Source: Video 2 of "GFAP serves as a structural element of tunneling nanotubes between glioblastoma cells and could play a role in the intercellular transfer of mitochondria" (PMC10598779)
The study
The authors use live imaging and confocal microscopy of the human glioblastoma line U87 MG to examine tunneling nanotubes, thin membrane bridges between distant cells, their cytoskeletal make-up, and their relation to mitochondria and cell stress.

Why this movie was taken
It is part of the basic description of bridges between U87 cells, apparently without a stress treatment. Living cells were filmed by time-lapse epifluorescence (20x or 40x). Red is MitoTracker Red CMXRos, which labels mitochondria; in Movie 2, CellMask Green Actin labels F-actin. Single panel, apparently an enlarged crop. Frame interval unsure: the methods say every 5–7 s, while the captions give 10-min (Movie 2) or 5-min (Movie 1) intervals. No clock or scale bar is visible in the frames seen.

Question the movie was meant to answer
How do labelled mitochondria behave in and between neighbouring cells and any bridge joining them?

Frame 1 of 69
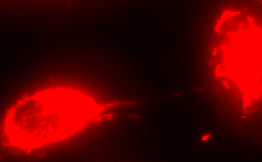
Two U87 glioblastoma cells appear to be joined by a thin bridge carrying a few mitochondria. MitoTracker Red enters mitochondria according to their membrane potential and then binds protein thiols, so the strong signal means both cells had energised mitochondria when loaded; later brightness is a weaker guide to potential. Both cell bodies are packed with mitochondria around the nucleus, which shows as a darker, unlabelled area in the teardrop-shaped cell. Saturation merges the dense networks, so single organelles resolve only at the neighbour's thin margin.

The teardrop cell tapers toward its neighbour and sends a thread of mitochondria into a narrow process. Beyond it, a faint line and two dim, elongated bodies continue toward the other cell, as expected for mitochondria inside a tunneling nanotube. The membrane and actin are not visible here, so continuity, and whether the tube is open-ended at the far cell, are inferred. A second, shorter row leaves the same pole, and one bright body lies apart from the line, perhaps in an unlabelled process or in debris.

In other cells, nanotubes contain F-actin and sometimes microtubules, along which motors with Miro adaptors can carry mitochondria. The movie tests whether these mitochondria move, in which direction, and whether any enter the other cell. One frame cannot show transfer.

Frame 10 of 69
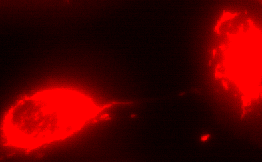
Two mitochondria in the presumed bridge are now moving toward each other. The brighter one shifts stepwise toward the neighbouring cell by about its own length, while the teardrop cell and its mitochondrial thread settle slightly the other way, so drift of the field cannot explain it. The fainter body, which starts close to the neighbour, travels back toward the teardrop cell by about half a length, and the gap between them shrinks by more than a third. Sliding or tension of the whole tube is therefore unlikely, because both would shift together. Separate motors pulling in opposite directions would fit, probably kinesin and dynein on microtubules or myosin on actin. The fainter body dims a little as it goes, but its shift is too steady to be fading alone. It may have come from the neighbour, though its origin was not filmed.

Nothing has entered the neighbour yet, and speed cannot be judged without a reliable interval and scale. The mitochondrion in the lower row alternates between compact and elongated without travelling, probably by bending or tilting in place. The isolated body stays put, so it gives no sign of transport.

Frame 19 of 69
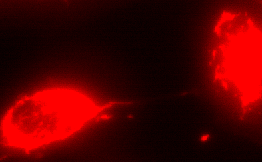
The two mitochondria in the presumed bridge go on converging. The brighter one slows: it edges toward the neighbour, slips back and edges forward again, for a net gain of about half its length, most of it near the end. The fainter body keeps travelling back toward the teardrop cell by about another half length, so opposite movement has now lasted over both intervals. Only a narrow dim gap is left between them, and the brighter one is drawn out toward its partner. Sustained opposite travel in one thin process favours separate motors on each organelle over a pull on the whole tube. The hesitation of the leading one fits opposing motors, or a tube too narrow for the two to pass. Close approach is supported, but fusion cannot be claimed, and nothing has reached the neighbour.

The outer mitochondrion of the lower row now creeps back toward the teardrop cell by about half its length, so it is not strictly stationary. The thread tip and the isolated body hold still, which argues against field drift. Dynein transport or slight shortening of an unseen process could cause this.

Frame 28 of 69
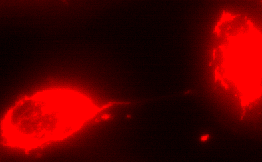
The brighter mitochondrion in the presumed nanotube makes another short run toward the neighbour and meets the fainter one coming the other way. It advances by roughly half its length within the first few frames of the interval and afterwards holds its place within the flicker, still well short of the neighbour's mitochondria. The neighbour's margin does not shift along the tube and the isolated body stays put, so drift does not explain the step. The pause begins when the two organelles touch, which suggests that they block one another in a narrow tube, although opposing motors or an obstruction at this spot would look the same.

The fainter body is no longer separable and remains only as a dim extension on the neighbour-facing side. The visible organelle is now a short, two-lobed form, most simply two mitochondria in contact; fusion or a bent single organelle cannot be told apart from this.

A faint line now runs slightly more clearly from the teardrop cell's thread to this organelle, supporting one continuous process, though better focus could reveal it. The thread tip draws back by about a third of a mitochondrial length, and the outer mitochondrion of the lower row shifts less. No transfer has occurred.

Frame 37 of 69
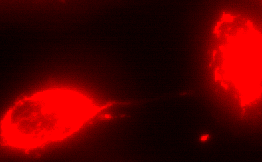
The outer mitochondrion of the lower row comes apart while its larger part heads for the teardrop cell. It stretches early in the interval, leaves a small dim piece almost where the whole organelle had been, and the larger piece travels about one length toward the cell body. Both pieces appear from one compact body with little change in summed signal, so separation of existing material, probably fission under pull, fits better than a new organelle arriving. Two touching mitochondria parting would look similar, because neither membrane nor Drp1 is labelled. The piece left behind and the nearly fixed brighter mitochondrion at the pole argue against retraction of the whole process and favour transport of one piece, plausibly by dynein.

At the same time the mitochondrion in the presumed nanotube reverses. After a slow start it slips back toward the teardrop cell by most of its own length, largely midway through the interval, then pauses, giving up its latest run and more. The isolated body stays put and the neighbour's margin does not shift along the tube, so this is not drift. The earlier advances were therefore not committed delivery, and no transfer has occurred. A faint piece remains on its neighbour-facing side.

The thread dims and broadens during these shifts while the isolated body does not, probably through a local focus change; loss of potential cannot be inferred.

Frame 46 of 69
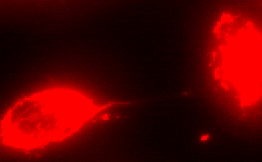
The larger piece of the split mitochondrion in the lower row continues toward the teardrop cell by roughly half to two-thirds of a length, mostly early and then slowing, and becomes compact. The small piece left behind barely moves, so the distance between them grows. The brighter mitochondrion at the pole stays almost in place. Movement of one piece between two nearly fixed ones again favours transport of that organelle, with dynein a likely motor, over shortening of the whole unseen process.

The mitochondrion in the presumed nanotube turns toward the neighbour again, but only by about a third of its length, early in the interval, and then it holds. The isolated body stays fixed, so field drift is not the cause. The organelle becomes shorter and brighter, as if its trailing part had caught up, although a tilt or focus change would look similar. Small reversals around one place fit opposing motors or a tight spot in the tube. No transfer has occurred.

The mitochondrial thread sharpens and brightens again, supporting a focus change, not lost dye or potential, as the cause of its earlier dimming.

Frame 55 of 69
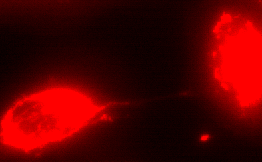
The larger piece of the lower row's mitochondrion completes its return to the teardrop cell's pole and meets the brighter one there. It holds at first and stretches into a short streak, closes most of the gap midway through the interval, then lies against the brighter body as an arm. The pair ends as two adjoining lobes, so contact is likely but fusion is not shown. The brighter mitochondrion barely shifts, and the small piece left farther out does not follow. This supports transport of a single organelle, probably by dynein if microtubules run there, over shortening of the process. A shape change in the brighter body while the returning piece fades cannot be fully excluded.

In the presumed nanotube, the mitochondrion makes no net progress but lengthens. Its brightest part first holds still while a dim tail extends back toward the teardrop cell, and it ends as a longer, dimmer streak that has not entered the neighbour. A backward pull on one end could stretch it, although defocus would contribute. The thread blurs and recovers during the same frames, again consistent with focus changes rather than lost potential.

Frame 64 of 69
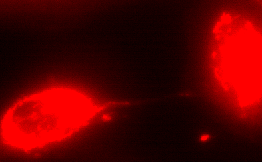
The mitochondrion in the presumed nanotube resolves into two small lobes lying in line along the tube, with no net advance. It is a single dim streak early in the interval; a dip appears in its middle around two-thirds of the way through, and the two lobes then persist, the nearer on the teardrop cell's side and the other facing the neighbour. They lie within the length the stretched organelle already covered, and their combined signal hardly changes, so a mitochondrion stretched and constricted in its middle fits better than arrival of a new one. Fission is possible but not shown, because the lobes have not moved apart; two mitochondria in close contact, resolved by sharper focus, would look the same. Neither lobe has entered the neighbour.

At the teardrop cell's pole, the two adjoining mitochondria of the lower row draw into one compact body, with the outer arm shortening gradually. This fits the returned mitochondrion packing against, or fusing with, its partner, although overlap would look the same without a matrix-mixing test. The small piece left farther out still does not follow, consistent with single-organelle transport rather than retraction of the whole process. The thread tip and isolated body hold still.

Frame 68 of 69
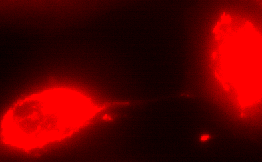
The mitochondria in the presumed nanotube remain stalled short of the neighbour, so the recording nears its end without a visible transfer. The two lobes persist at nearly constant spacing, with shifts no larger than the flicker. A lasting pair or a constricted organelle therefore fits better than a momentary focus effect, but their failure to part gives no evidence of completed fission. Opposing motors or a tight spot in the tube could hold them there.

At the teardrop cell's pole, the returned mitochondrion and its partner stay compact at first, then appear as two adjoining lobes again at the end. This slightly favours close packing over full fusion, although a fused organelle could also bend.

At the neighbour's lower tip, away from the bridge, a small mitochondrial spot becomes distinct again. The tip already held such spots at the start of the movie, and they later blurred, so a return to focus or movement within the tip is likelier than a new arrival; it is not cargo coming through the tube. The neighbour's edge also goes on brightening, while the teardrop cell's hardly changes. With nothing seen entering, this probably reflects thickening of the cell, movement of its own mitochondria or a focus change.

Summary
Two U87 cells packed with mitochondria appear joined by a thin process, presumably a tunneling nanotube; only the mitochondrial channel is shown, so neither its membrane nor its actin can be seen. The teardrop cell feeds a thread of mitochondria into its base, and two more mitochondria occupy the span. They converge: the brighter advances toward the neighbour over frames 1–22, while the fainter travels back from near the neighbour, until they meet at frames 20–22. The brighter one then pauses, slips back over frames 31–36, recovers slightly by frame 41 and stalls. It lengthens toward the teardrop cell from about frame 49 and shows two lobes from frame 61 to 68. Below the thread, an outer mitochondrion separates into two pieces (frames 32–34); the larger returns to the teardrop cell's pole by frame 53 and packs against another, while the small piece stays behind. Opposing motors probably drive these movements: in other work, the adaptor TRAK2 links kinesin and dynein on mitochondrial cargo [PMC8319186]. Tube tension or narrowing are alternatives.

Elapsed time is uncertain: about 6–8 minutes at 5–7 s per frame, but roughly 6 or 11 hours at 5 or 10 minutes. The nearly stationary cell bodies favour the short interval, though this is a guess.

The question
The movie answers partly. Mitochondria in the presumed bridge move separately from the cell bodies and the isolated body, and in both directions at once (frames 1–22). The brighter one ends about one and a half of its own lengths nearer the neighbour but at least three lengths short of it, so the movie shows motility without transfer. In a separate presumed process, one piece of a mitochondrion returns to its cell (frames 32–53) while the other does not move with it. Within the cell bodies, dense saturated networks hide individual behaviour. The faint line, which becomes somewhat clearer with time, supports one continuous process, but without a membrane or actin label it cannot show whether the tube opens into the neighbour. The origin of either cargo is uncertain. MitoTracker can also label non-mitochondrial membranes and pass between cells as dye [PMC10917768], so faint signal alone would not prove a transferred organelle.

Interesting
1. The two bridge mitochondria approach from opposite sides, and the advance stops where they meet (frames 1–28). The tube may be too narrow for them to pass, or a constriction, junction or motor balance may lie there; the later stall stays within about one length of this place. Confident of the convergence, unsure of the cause. Test with two differently labelled cells, super-resolution or correlative electron microscopy, and nocodazole or dynein inhibition.

2. The lower mitochondrion's separation, the bridge cargo's reversal and a blur of the thread all fall within frames 31–36. The new positions outlast the blur, so focus alone does not explain them; a local pull or tilt of the cell's pole could link them. Moderately sure of the timing. Whether the separation is fission, and whether the two-lobed cargo (frames 61–68) is a second case, needs matrix photoactivatable GFP and labelled Drp1.

3. The thread's tip withdraws by about two-thirds of a mitochondrial length, mostly by frame 28, while the bridge cargo gains ground, so base and span are moved independently. Moderately sure of the shift, unsure of the cause.

4. The glow beside the neighbour rises by about half over the movie, against less than a tenth at the teardrop cell, and the mitochondria at its margin blur late. Thickening, rearranged mitochondria, dye uptake or focus could do this. Low confidence in the cause; a z-stack and an unsaturated exposure would tell.

